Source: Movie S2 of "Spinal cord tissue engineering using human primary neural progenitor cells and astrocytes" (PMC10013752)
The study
The authors culture neural progenitor cells (hscNPCs) and astrocytes (hscAS) from human fetal spinal cord, alone or together, on a linearly ordered collagen scaffold coated with poly-L-ornithine and fibronectin, and transplant the constructs into rats with a completely transected spinal cord.

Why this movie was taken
It is the hscNPC-alone condition, without added astrocytes, filmed for comparison with the co-culture. Single panel, labelled "hscNPC". Live cells were loaded for 60 min with Fluo-4 AM (green, brighter when intracellular calcium rises), washed and imaged on a confocal system with temperature and CO2 control. No stimulus is mentioned. The methods give one image every 2 s for 20 min; how much of this the file covers, and its playback speed, are not stated. The age of the culture, and whether these cells also carry GFP (used elsewhere in the study), are not stated for this movie. No clock or scale bar is printed.

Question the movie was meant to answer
How does the calcium signal of individual cells behave over time when hscNPCs are cultured alone?

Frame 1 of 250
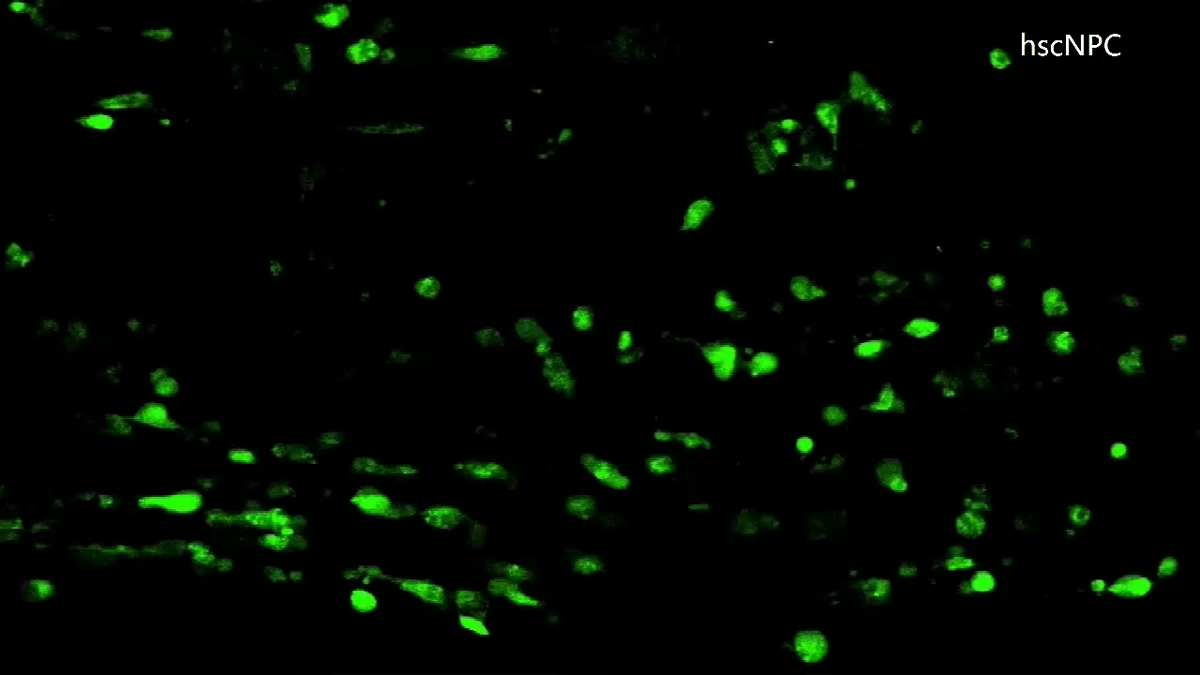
Human fetal spinal cord progenitors are growing here without added astrocytes, and Fluo-4 trapped in their cytoplasm reports free calcium. Such cells normally hold resting calcium near 100 nM by pumping it out of the cell and into the endoplasmic reticulum. In other progenitor cultures, spontaneous rises come from IP3-gated store release and store-operated entry, and, as neurons mature, from voltage-gated channels. Gap junctions or released ATP can spread a rise between neighbours. With no stimulus mentioned, the movie asks whether these cells fire on their own, and whether they do so singly or together. Images 2 s apart would follow slow transients but blur single-spike signals.

At the start, the cells are sparse, mostly single or in small clusters. Many in one band are spindle-shaped and share a long axis, probably guided by the ordered collagen, while others are rounded with few visible processes, suggesting limited contact for signalling. Their Fluo-4 signal ranges from barely visible to saturated, but one frame cannot separate high calcium from dye loading, cell thickness, focal depth or possible GFP. The small, uniformly bright round cells could be active, poorly attached, or calcium-overloaded and dying; only changes over time can show which cells are signalling.

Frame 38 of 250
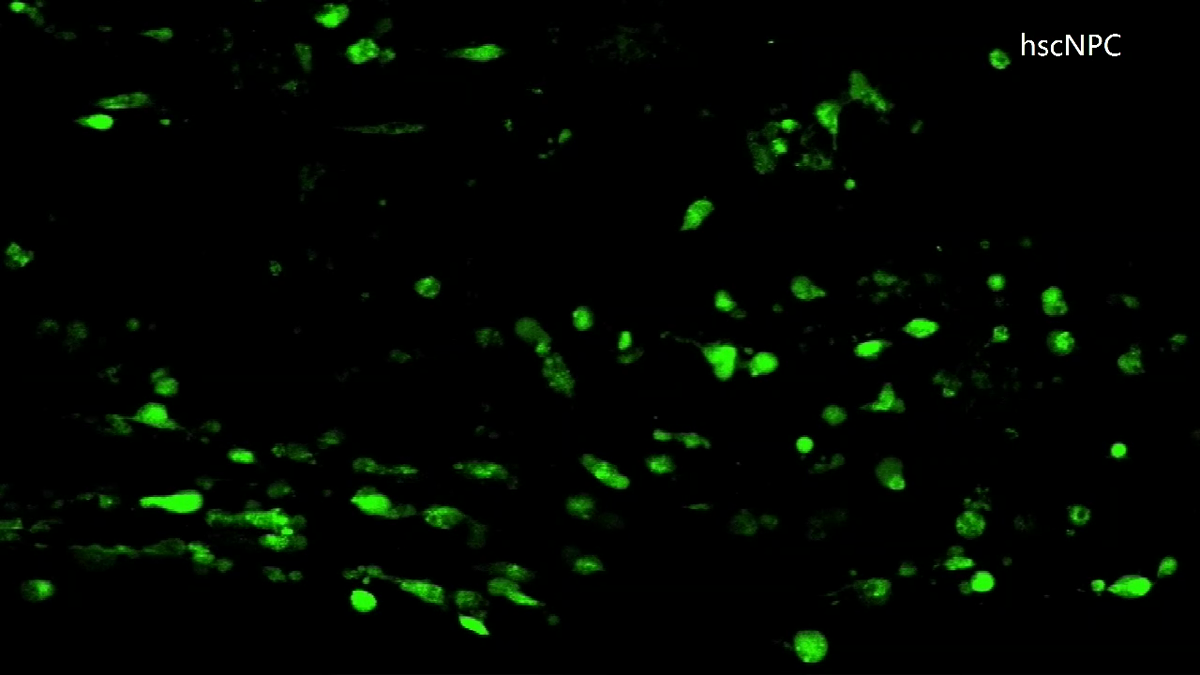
The progenitors hold their calcium steady over this interval: no cell shows a clear rise and fall, and no signal spreads between neighbours, even in the small clusters or the aligned band. Pumping and leak are probably in balance in most cells, without store release or channel opening large enough to shift Fluo-4 visibly.

The bright cells seen at the start stay bright and the dim ones stay dim, so those differences were not mainly brief transients caught in progress. They more likely reflect dye loading, thickness, focus, possible GFP or a lasting difference in calcium. The small round bright cells neither flash nor fade, which makes a brief calcium spike an unlikely explanation but leaves sustained overload open; saturation could also hide further rises in them. Cells also keep their shape and place.

Silence here does not show that the cells cannot signal: the real time covered is uncertain, and infrequent or very short events could be missed.

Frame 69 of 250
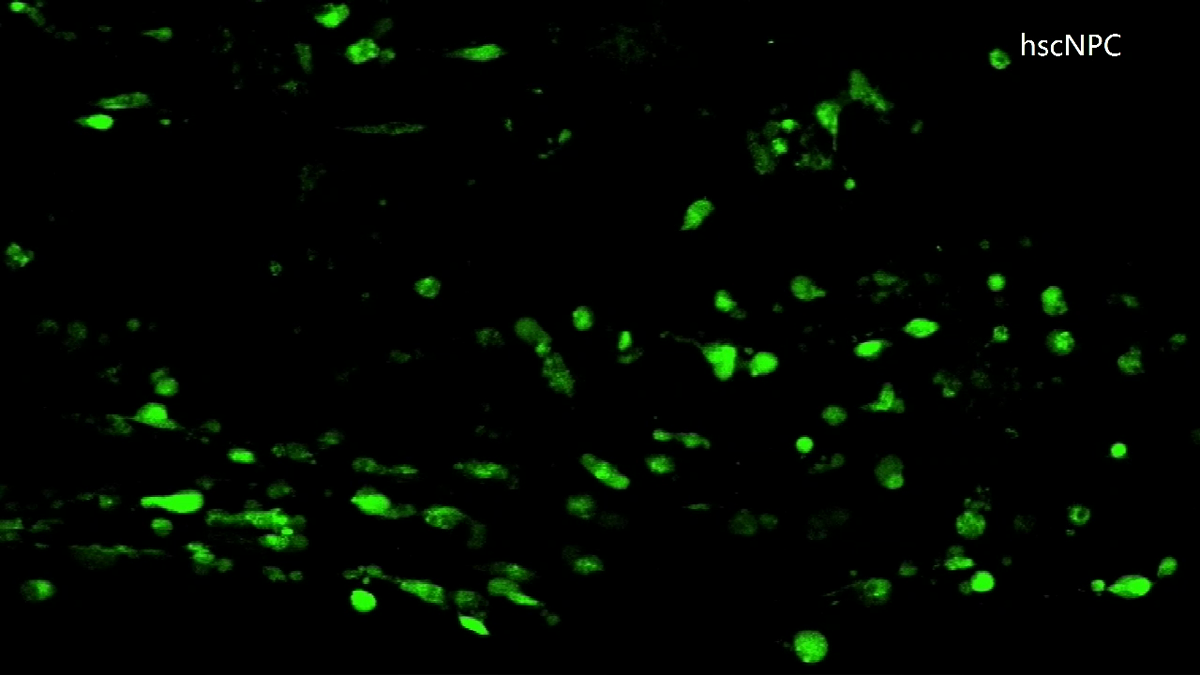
One progenitor in the aligned band rounds up and leaves its strand, while its neighbours stay quiet. It starts as a faint, elongated body lying along a thin process. It then bulges to the side and ends as a compact ball between the strand and the bright, bottle-shaped cell, leaving the strand thinner. Most of the shift takes only a few frames, after which the cell mainly tightens, so adhesions probably gave way and the cortex contracted. At the stated imaging rate this would be quick for mitotic rounding; detachment or early death fits better, though neither is shown.

The cell's Fluo-4 signal also becomes stronger as it compacts. A calcium rise could drive actomyosin contraction, but gathering the same dye into a thicker, smaller body, or bringing it into focus, would look similar. No adjacent cell brightens in turn, so no spreading signal is evident. Elsewhere, calcium shows no clear transient.

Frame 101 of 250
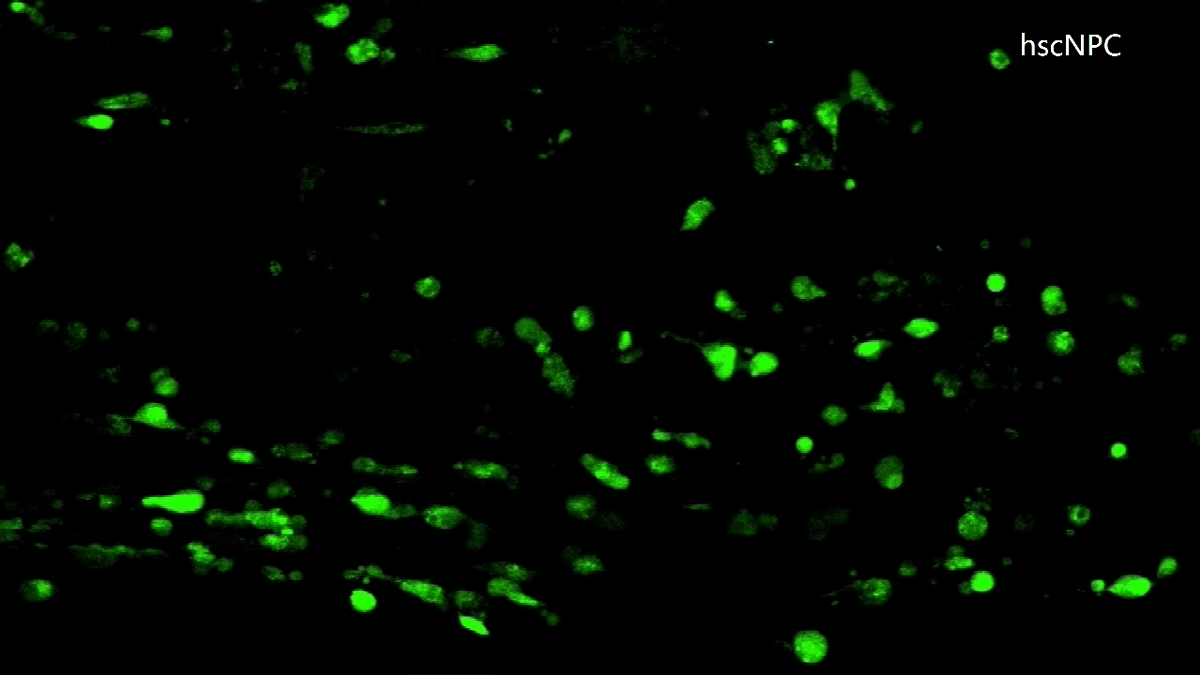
One small round progenitor, lying apart from the aligned band, raises its calcium signal and holds it there while its neighbours stay quiet. Its centre is already strong at the start, so the rise shows mainly as the dimmer rim filling in. The cell's total Fluo-4 signal grows by about half, mostly over some fifteen frames mid-interval, then stays near saturation without falling. This is a slow step rather than a spike. Store release followed by sustained calcium entry could produce it, as could failing pumps or a leaky membrane in a stressed cell; its round, process-free shape makes stress plausible, but no blebbing or dye loss shows death. It also looks about a quarter larger in area, from mild swelling or simply the brighter rim, and a small shift of the cell in depth could add to both changes.

The nearby round cells do not brighten in turn, so the rise stays within one cell. A mottled progenitor farther away shifts slightly and becomes rounder without clearly brightening, so rounding need not bring a visible calcium rise. The cell that left its strand stays compact, neither respreading nor dividing.

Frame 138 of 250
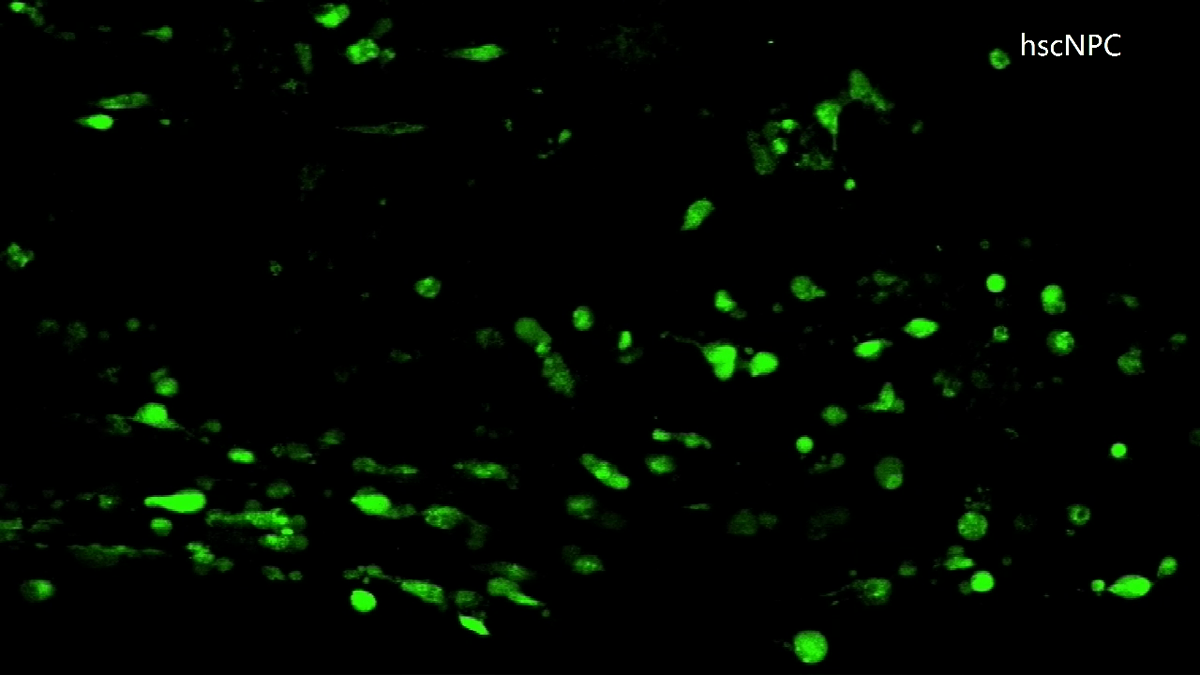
The small round progenitor that brightened earlier loses part of its calcium signal and then regains it, while the rest of the population stays quiet. Its Fluo-4 signal first holds near saturation, falls by about a quarter over some ten frames past mid-interval, stays low for roughly another ten, then climbs back almost to its former level by the end. A fall and return like this suggests that calcium removal still worked and that entry or store release then resumed, so irreversible pump failure or a steady leak becomes less likely. The dimming affects mainly the rim, and the cell looks smaller while dim. A weakly held cell moving slightly in depth, or shrinking and swelling, could therefore look much the same; neighbouring cells do not dim with it, so a general focus shift does not explain it. The cell neither bursts nor loses its dye for good.

No adjacent cell brightens together with it or in sequence, so this fluctuation recruits no neighbour. The spindle-shaped and mottled round cells keep their general form, with no visible division or new process outgrowth. Elsewhere, Fluo-4 stays flat, as expected if calcium entry and removal are balanced. One fall and rise in one cell is not a rhythm, and very brief events could still be missed.

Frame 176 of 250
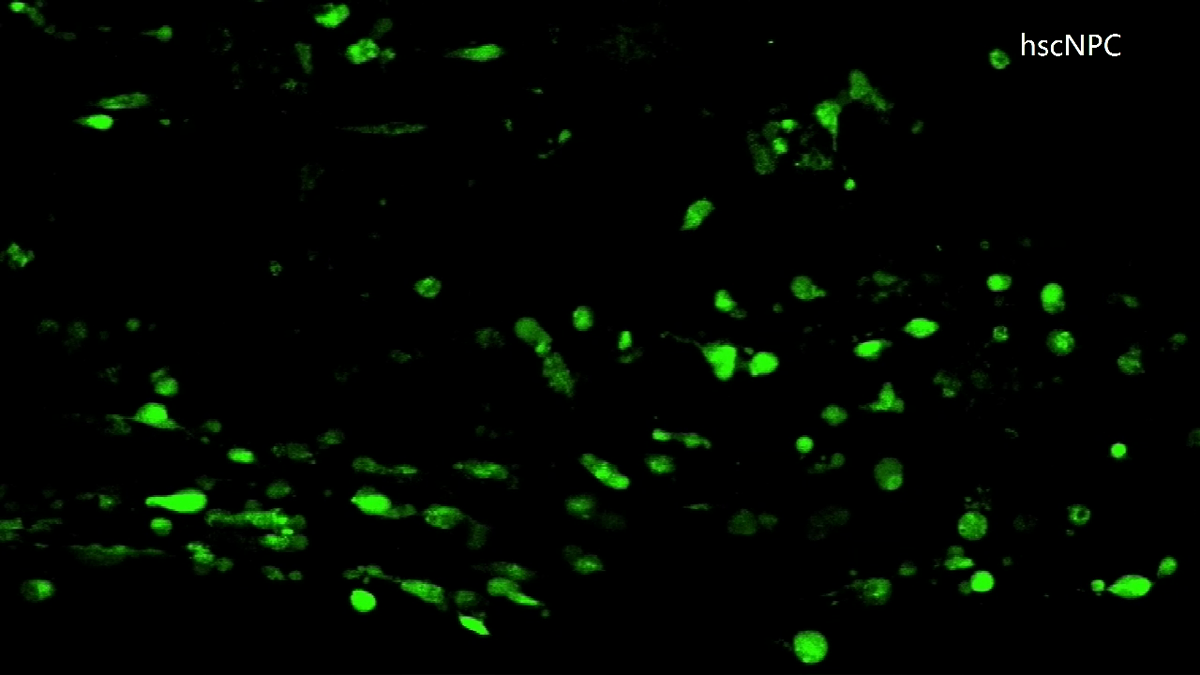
The small round progenitor that dimmed and re-brightened now abruptly changes shape, while the calcium signal in surrounding cells stays flat. It is a smooth, near-saturated ball at first, then pushes out a lobe on one side: most of it appears within a frame or two, and it fills over about seven. The lobe does not pinch off, but it dims and shrinks slightly over the rest of the interval. Neighbours stay equally sharp, so a general focus shift is unlikely.

The speed and one-sidedness suggest a bleb, in which pressure drives cytoplasm out where the membrane comes away from its actin cortex. The lobe forms only about ten frames after the cell's second Fluo-4 rise, so high calcium could have prepared it. In blebbing carcinoma cells, store-operated entry through Orai1 raises calcium in expanding blebs, and raising calcium with an ionophore enlarges them (PMC7817837). Here the order fits, but cause is not shown. Dying cells also bleb, as their actomyosin contracts, although the retained dye argues against membrane rupture. The cell, or a tight pair, turning over could look similar, and two separated daughters are not seen.

After the lobe fills, the cell's total signal falls by almost a fifth, which could be calcium recovery or a thinner part lying in focus. No neighbour responds with a clear Fluo-4 rise, so the change stays local.

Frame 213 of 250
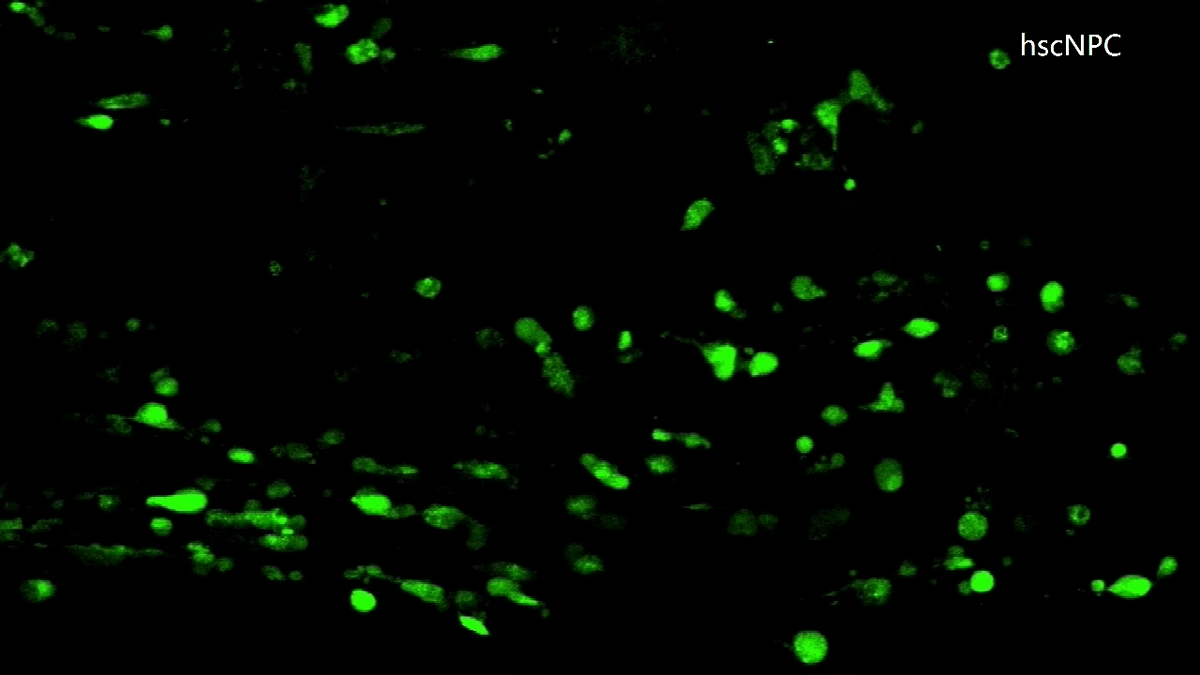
The population stays quiet, with no brief Fluo-4 transient and no shared or spreading rise, while the lobed round progenitor slowly draws back toward a ball. Its dim lobe fades and shrinks in steps, and the cell becomes less elongated, with a dim margin still on that side at the end. Its total Fluo-4 signal falls by roughly a tenth at the same time. Partial calcium recovery would do this, but so would a smaller lobe in the focal plane, and near-saturation limits the reading of the core.

If the lobe was a bleb, actin probably reassembled beneath its membrane and myosin drew it partly back. In blebbing carcinoma cells, ezrin limits store-operated calcium entry as blebs retract (PMC7817837), so a falling signal would fit. Retraction needs ATP and a working cortex, which argues against terminal collapse, though stressed and dying cells can also bleb and retract. A rotating cell or tight pair remains possible, and no daughters separate.

The larger, two-part round cell beside it changes the other way: its brighter end strengthens gradually and its dimmer end weakens a little while its long axis turns by about ten degrees. Slow turning on weak attachments could shift the bright part into focus, so a calcium rise is not needed. Other bright round cells keep their dye and shape.

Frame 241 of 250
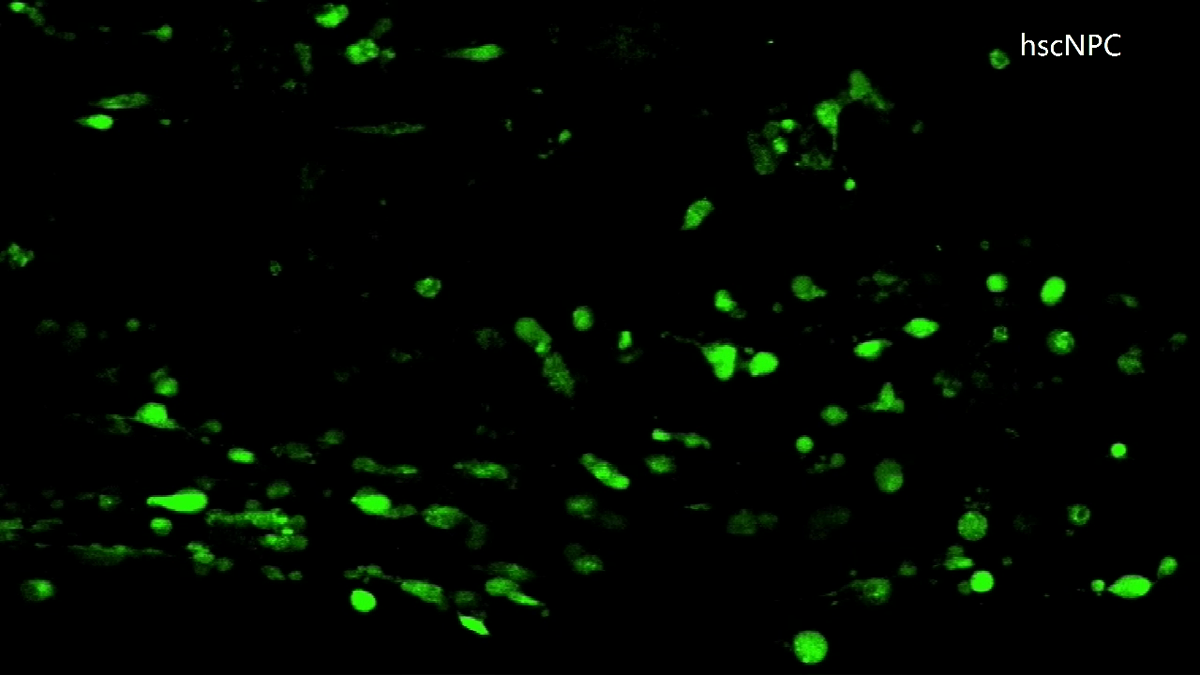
Two neighbouring round progenitors change shape in this interval, while the rest of the population keeps its calcium signal steady. The smaller, the cell that formed a lobe earlier, loses most of its remaining elongation in the first half and holds a nearly round outline; its dim margin then shrinks a little more near the end. The larger beside it keeps an upright oval with a dimmer lower end until about six frames before the close, then swings by roughly twenty degrees and becomes an almost evenly bright, tilted oval.

The tilt suggests that the larger cell turned on weak attachments, perhaps with a cortical contraction that drew its dim end back in. Its total Fluo-4 signal rises by about a tenth while its outlined area hardly changes, so brightening and turning come together. A calcium rise filling the dim end could do this, but so could a thicker region brought into focus, and near-saturation hides the rest. Because the smaller cell rounded first, a single shared tug on the scaffold is less likely to explain both changes; their late coincidence could still reflect one, or chance.

Other nearby cells do not respond, so there is still no evidence of coordinated calcium activity.

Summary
Human spinal cord progenitors, some aligned along what is probably the collagen's ordered axis, mostly kept Fluo-4 steady, as expected when calcium entry and leak balance pumping. If each frame is one 2 s image, the movie lasts about 8 min; if it spans all 20 min, times are about 2.4-fold longer. The file renews much of its picture only every 12–13 frames, so slow changes are timed no better than that.

Between frames 51 and 58 (1.7–1.9 min), a progenitor left its strand and rounded up. A small round cell brightened mainly over frames 75–90 (2.5–3 min), dimmed by about a quarter by frame 127 (4.2 min) and recovered by frame 138 (4.6 min). At frame 146 (4.9 min) it pushed out a side lobe, which then dimmed and drew back until the cell was nearly round by frame 226 (7.5 min). Its larger neighbour slowly turned and brightened throughout, then swung into a smooth, tilted oval over frames 235–241 (about 8 min). The bottle-shaped cell in the aligned band slid blunt end first by roughly a tenth of its length. No wave spread through the population.

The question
The movie answers partly. Individual progenitors cultured alone mostly hold a flat, cell-specific Fluo-4 level: bright and dim cells largely keep their rank from frame 1 to frame 241. Some drift slowly up or down, and one smooth rounded cell nearly doubles its signal. The exception is the small round cell, which rises, partly falls and rises again over tens of frames before its lobe forms. This is too slow to resemble neuronal spiking and is confounded by its changing shape.

In the matching co-culture movie, several cells or processes flash for a few frames. The same search finds no such flash here apart from cells that move or change shape. That fits astrocytes supporting spontaneous calcium activity, but the co-culture field holds many more cells and this is one field each. In another human neural stem cell line, more than half of the cells showed spontaneous transients (PMC5671755), so silence is not a fixed trait of progenitors. Saturation, uncertain timing, possible GFP and the lack of a stimulus or ionophore control mean that silence here does not prove inability to signal.

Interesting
First, two rises in Fluo-4 preceded lobe formation in one cell, and the signal fell as the lobe shrank. Store-operated calcium entry can enlarge blebs in carcinoma cells (PMC7817837); early death or a cell rolling in depth could also fit. I am fairly confident of the order, but not of the cause. Unsaturated ratiometric calcium imaging with a membrane marker, annexin V and propidium iodide, with and without calcium chelation or Orai1 block, would test it.

Second, its larger neighbour changed from a mottled, two-part body to a smooth, bright oval, and a mottled cell farther away also rounded and became more even. Dye may be redistributing, or weakly attached cells may be turning or contracting. My confidence in the shape change is high, but low for calcium. Z-stacks with a calcium-insensitive dye and myosin inhibition would separate these.

Third, the strand cell detached quickly without its neighbours visibly responding. It could be migrating, entering mitosis or losing adhesion, and none is established. Longer imaging with chromatin, actin and adhesion markers, while varying the fibronectin coating, would distinguish them.

